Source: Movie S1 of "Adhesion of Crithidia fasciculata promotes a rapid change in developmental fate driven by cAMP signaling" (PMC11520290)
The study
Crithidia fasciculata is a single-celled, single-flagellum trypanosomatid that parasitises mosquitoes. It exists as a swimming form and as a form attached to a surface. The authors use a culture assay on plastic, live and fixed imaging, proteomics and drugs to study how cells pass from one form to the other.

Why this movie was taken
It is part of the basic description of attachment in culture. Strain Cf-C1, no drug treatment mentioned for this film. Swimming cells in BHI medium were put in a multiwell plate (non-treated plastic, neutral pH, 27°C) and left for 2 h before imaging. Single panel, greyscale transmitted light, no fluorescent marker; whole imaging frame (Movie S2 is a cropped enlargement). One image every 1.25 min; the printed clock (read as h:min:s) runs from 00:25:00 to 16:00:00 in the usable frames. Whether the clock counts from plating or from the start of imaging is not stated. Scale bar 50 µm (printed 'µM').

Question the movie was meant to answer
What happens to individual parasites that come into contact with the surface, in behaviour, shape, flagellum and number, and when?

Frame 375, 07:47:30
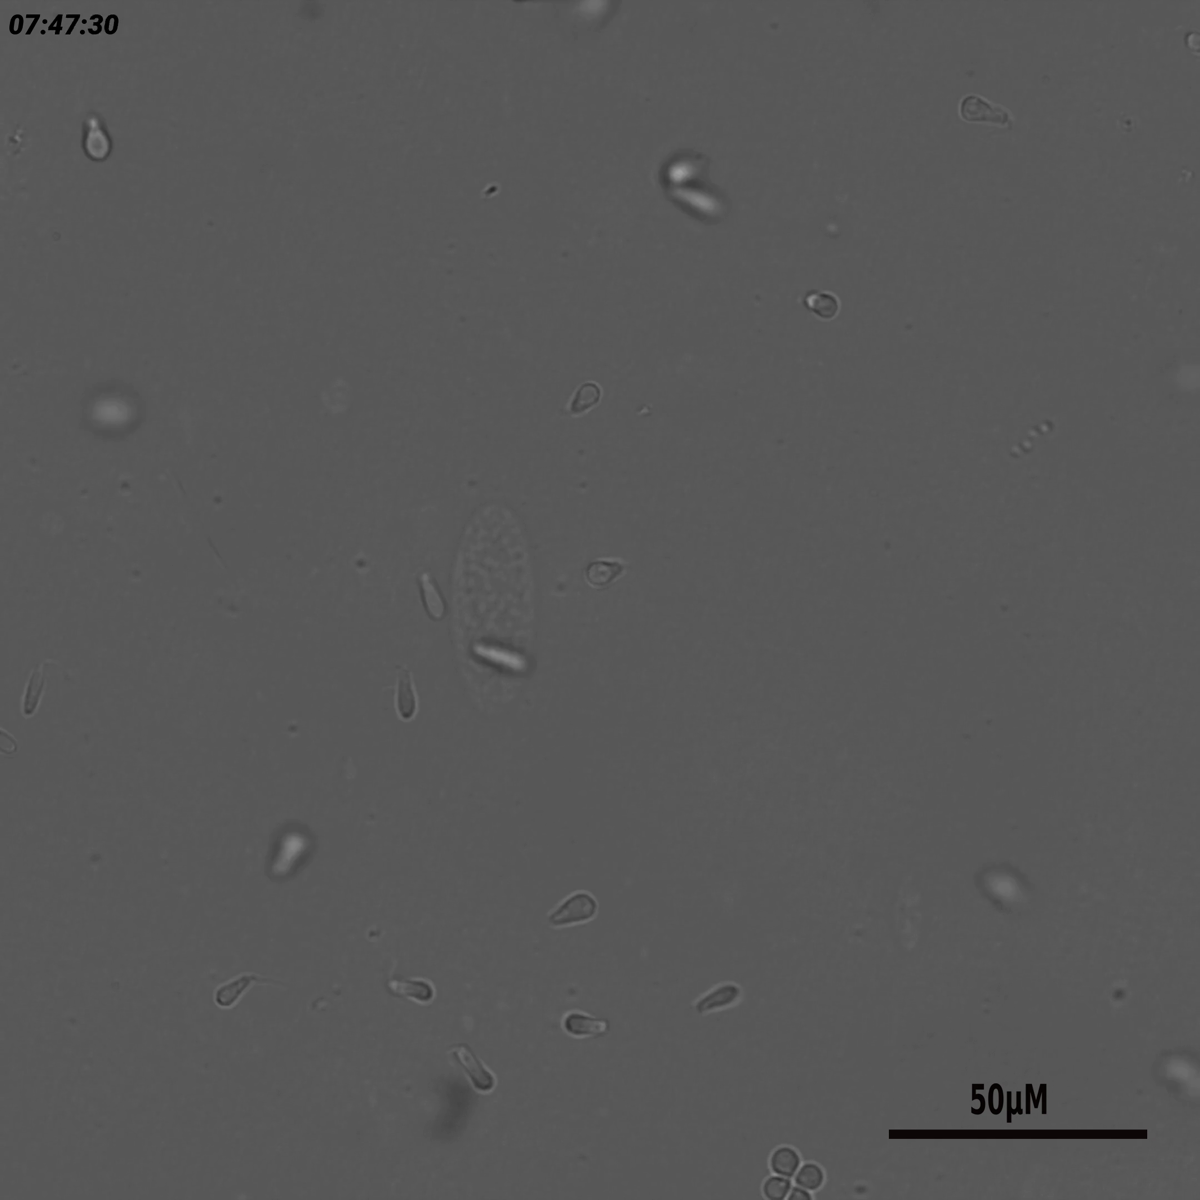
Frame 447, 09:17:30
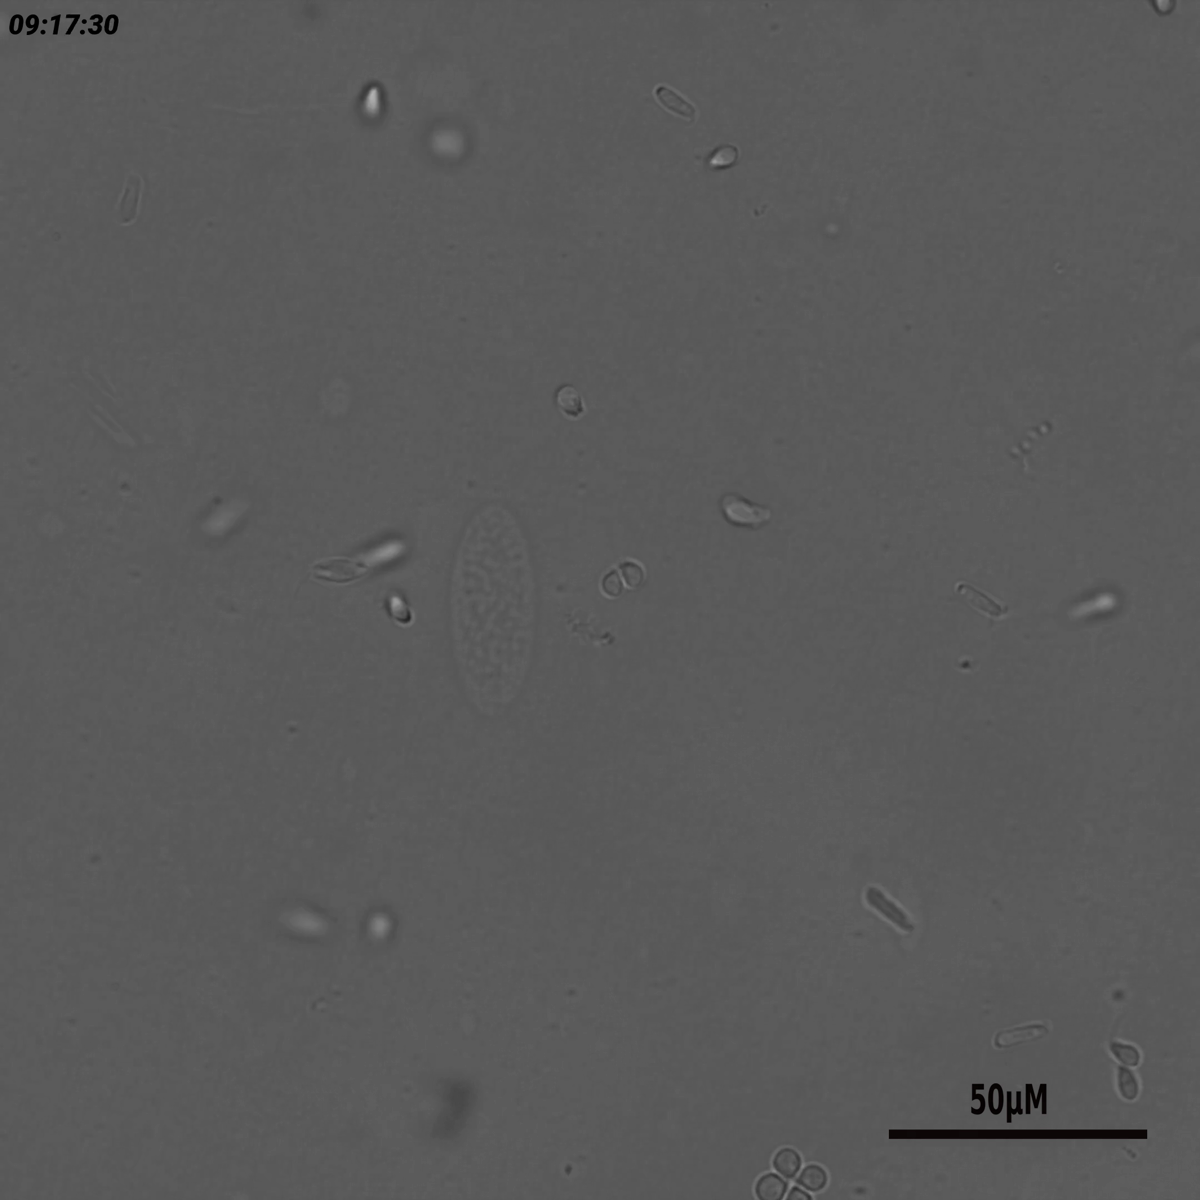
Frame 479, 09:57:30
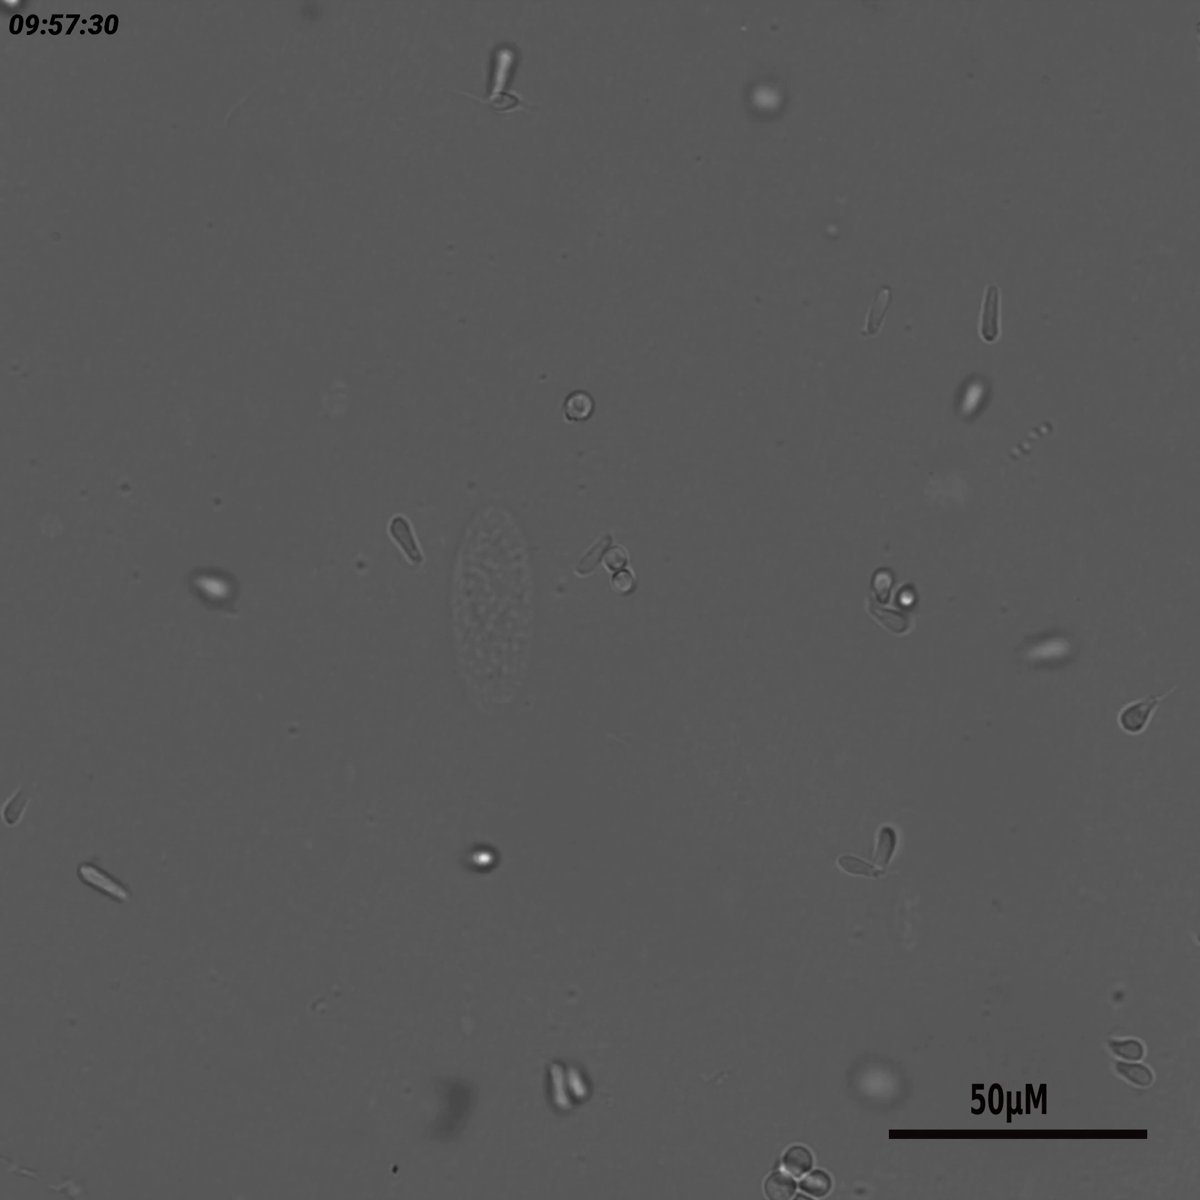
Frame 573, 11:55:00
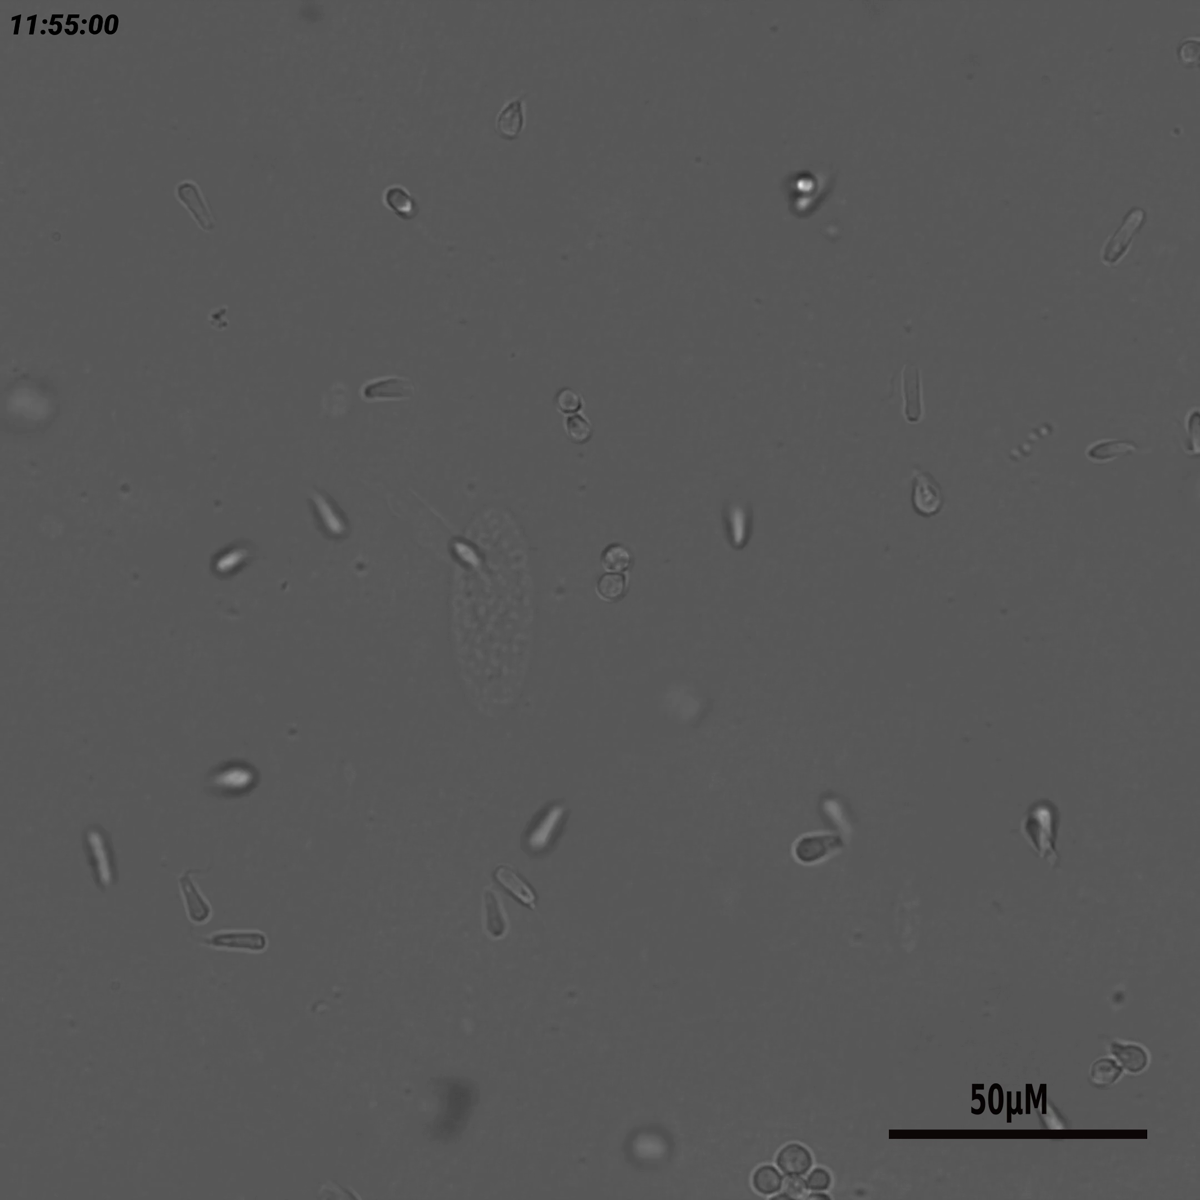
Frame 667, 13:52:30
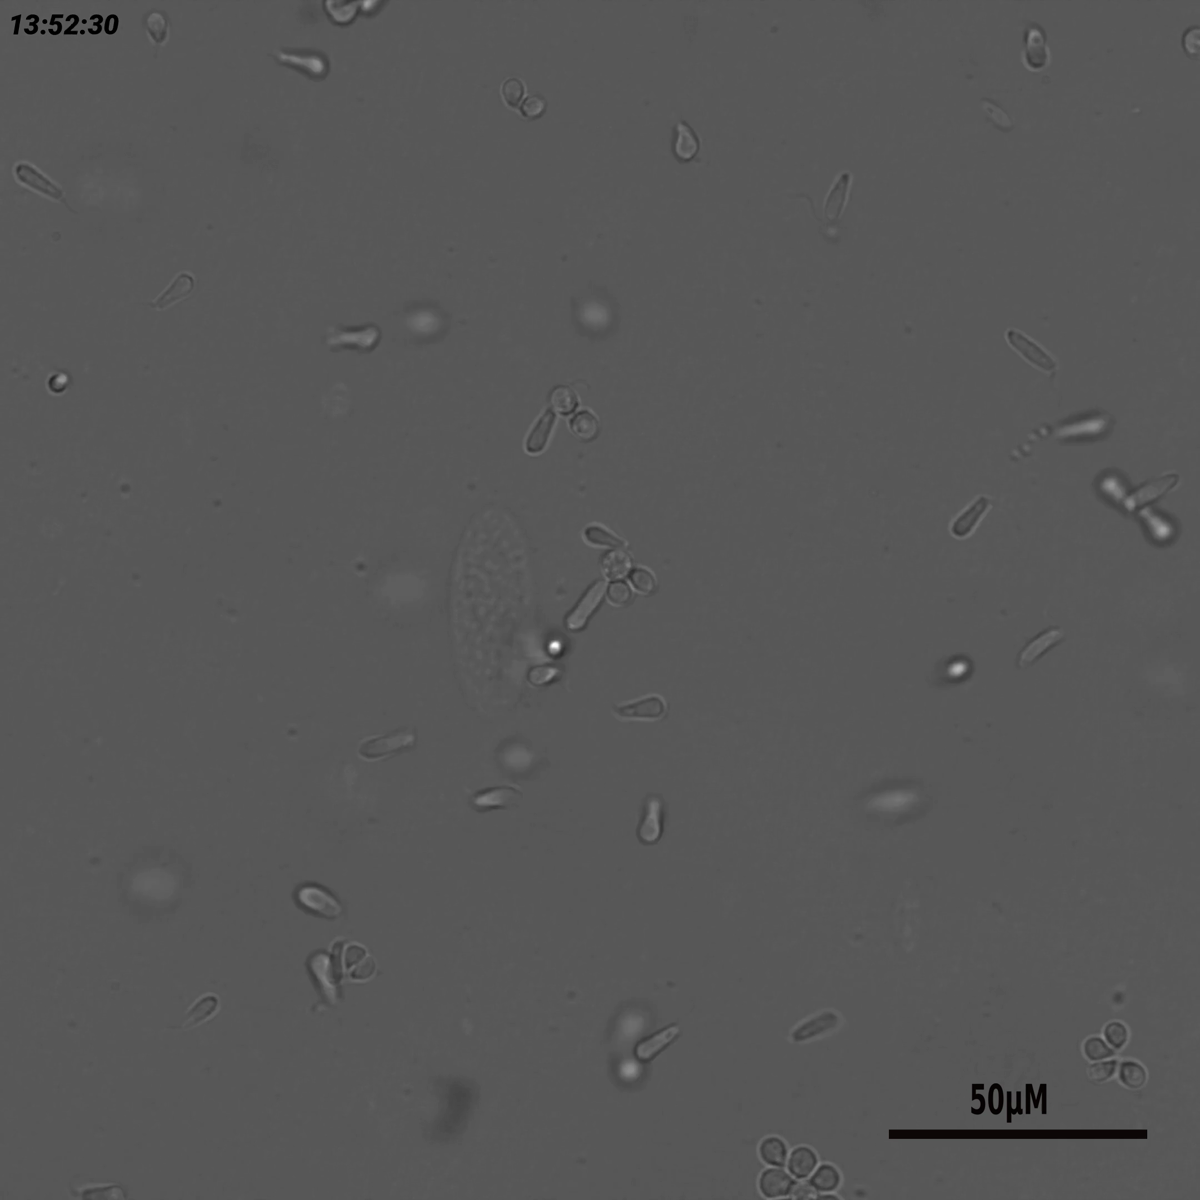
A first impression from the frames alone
One daughter stays and its sister leaves when a cell settles while dividing. In five of the six arrivals that were dividing or just divided, the halves parted and one left within about 10-30 min while the other held the site. Daughters born later in established families were both kept. The sisters share their arrival and local plastic, so the split suggests an intrinsic difference, although chance loss of a weakly held cell is possible. In trypanosomatids the two daughters generally carry flagella of different age. That one of these, perhaps the new short one, anchors is a guess.

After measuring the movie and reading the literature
When a dividing parasite settles, one daughter leaves
In five of six cases where a paired or dividing parasite settled and held on, one daughter left within about half an hour while the other stayed, which the authors already report; the film cannot show whether the two daughters differ.

Three tests that would show a built-in difference between sisters failed or could not be run. The staying cell's flagellum could not be identified in any of five cases, an unselected count of dividing contacts was not obtained, and a simple independent-loss model was not rejected. The interpretation therefore stays open.

What is seen is sound. Crithidia fasciculata swimmers sometimes settle as pairs or while dividing. In this one field, six such arrivals kept at least one cell, and in five of six one cell left and the other held the site. At the central site a joined pair becomes one cell between frames 279 and 281, and at the top between 471 and 473. At upper-left, lower-left and below the centre the furrow is visible and the daughters separate where they stand before one goes. Delays run from about 10 to 30 minutes; at the below-central site passing neighbours leave the moment uncertain. All five stayers hold their sites in the last frames. The exception, at the right, kept both daughters for at least 150 minutes and formed a rosette.

The authors report this. Their text says that one cell of an attached pair will typically detach and swim away, and the Video S2 legend describes the central event as a dividing pair of which one leaves. Figures 1 to 3 do not plot it. Only the tally, delay and exception remain.

Evidence on cause points both ways. The six cases were chosen because a cell stayed, and at least one furrowed cell stood for three sampled frames and left whole, making five splits in seven. If daughters leave independently at five in twelve, five or more splits in six has probability 0.22, and more if loss is commoner. Yet the first divisions of attached cells kept both daughters in three of three, and two of two single settlers stayed. The contrast in splitting gives p=0.048, weakening to 0.17 by hand once the double loss is counted. It hints that settling divisions are special, which immature adhesion would explain as well as sister identity; neither is tested.

Earlier time-lapse found that attached C. fasciculata cells give two stayers or two leavers, agreeing with the later divisions here. In fixed Leishmania, only the old flagellum was attached while the new one was short, opposite to the reader's guess. Marking the old flagellum, and counting every dividing contact including those that leave whole, would decide.

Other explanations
1. Intrinsic difference between sisters (old versus new flagellum). For: T. brucei daughters differ by flagellum (abstract, PMC6771564); in dividing attached Leishmania with a short new flagellum only the old one was attached, opposite to the reader's guess that the new one anchors. Against: the stayer cannot be assigned because flagella are faint and sisters change places between frames (top f467-473, central f277-281); both stayed at the right site; at least one cell lost both. Probability about 0.2.
2. Sister dislodged by passing swimmers. For: swimmers touch lower-left (f667-669, f677) and below-central pairs (f731, f735). Against: none near at top f469-473 or central f275-281. About 0.1.
3. Unrelated swimmers that met. Against: furrows in 3 of 5 splits. Possible for central and top only; the paper itself calls the central one a dividing pair. About 0.04.
4. Artefact of drift, focus or repeated frames. Against: dust stays fixed and both cells are sharp before the loss. Under 0.01.

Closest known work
Nearest: PMC11520290 (source, opened): same film, same result in text and legend. Left as new: only a tally (5 of 6), the delay (about 10-30 min) and the exception.
PMC6687205 (opened): C. fasciculata rosettes; attached cells give two stayers or two leavers. Differs: established cells, not first settlement.
PMC10734937 (opened): review; C. fasciculata attached divisions seem symmetrical, while attached T. brucei can divide into one attached and one pre-metacyclic cell.
PMC10195081 (opened): fixed dividing Leishmania haptomonads, both flagella attached or only the old when the new is short; no daughter fate.
PMC6771564 (opened; abstract): T. brucei daughters differ; attachment not covered in passages returned.
PMC5957336 (abstract only): asymmetric division in T. congolense.
Reference 28 of the source was not identified or read.

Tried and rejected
Segmentation and linking to count every lasting contact: most 3-frame chains were by eye different swimmers at one spot, so no unselected loss rate was obtained. Flagellum length of stayer versus leaver: identities lost, 0 of 5 assigned. Independent-loss model: does not reject chance. Fisher comparison with later divisions: p=0.048 on selected cases, 0.17 with the double loss. My first reading of the below-central departure (last pair at f739) was withdrawn: the site shows one cell at f737.

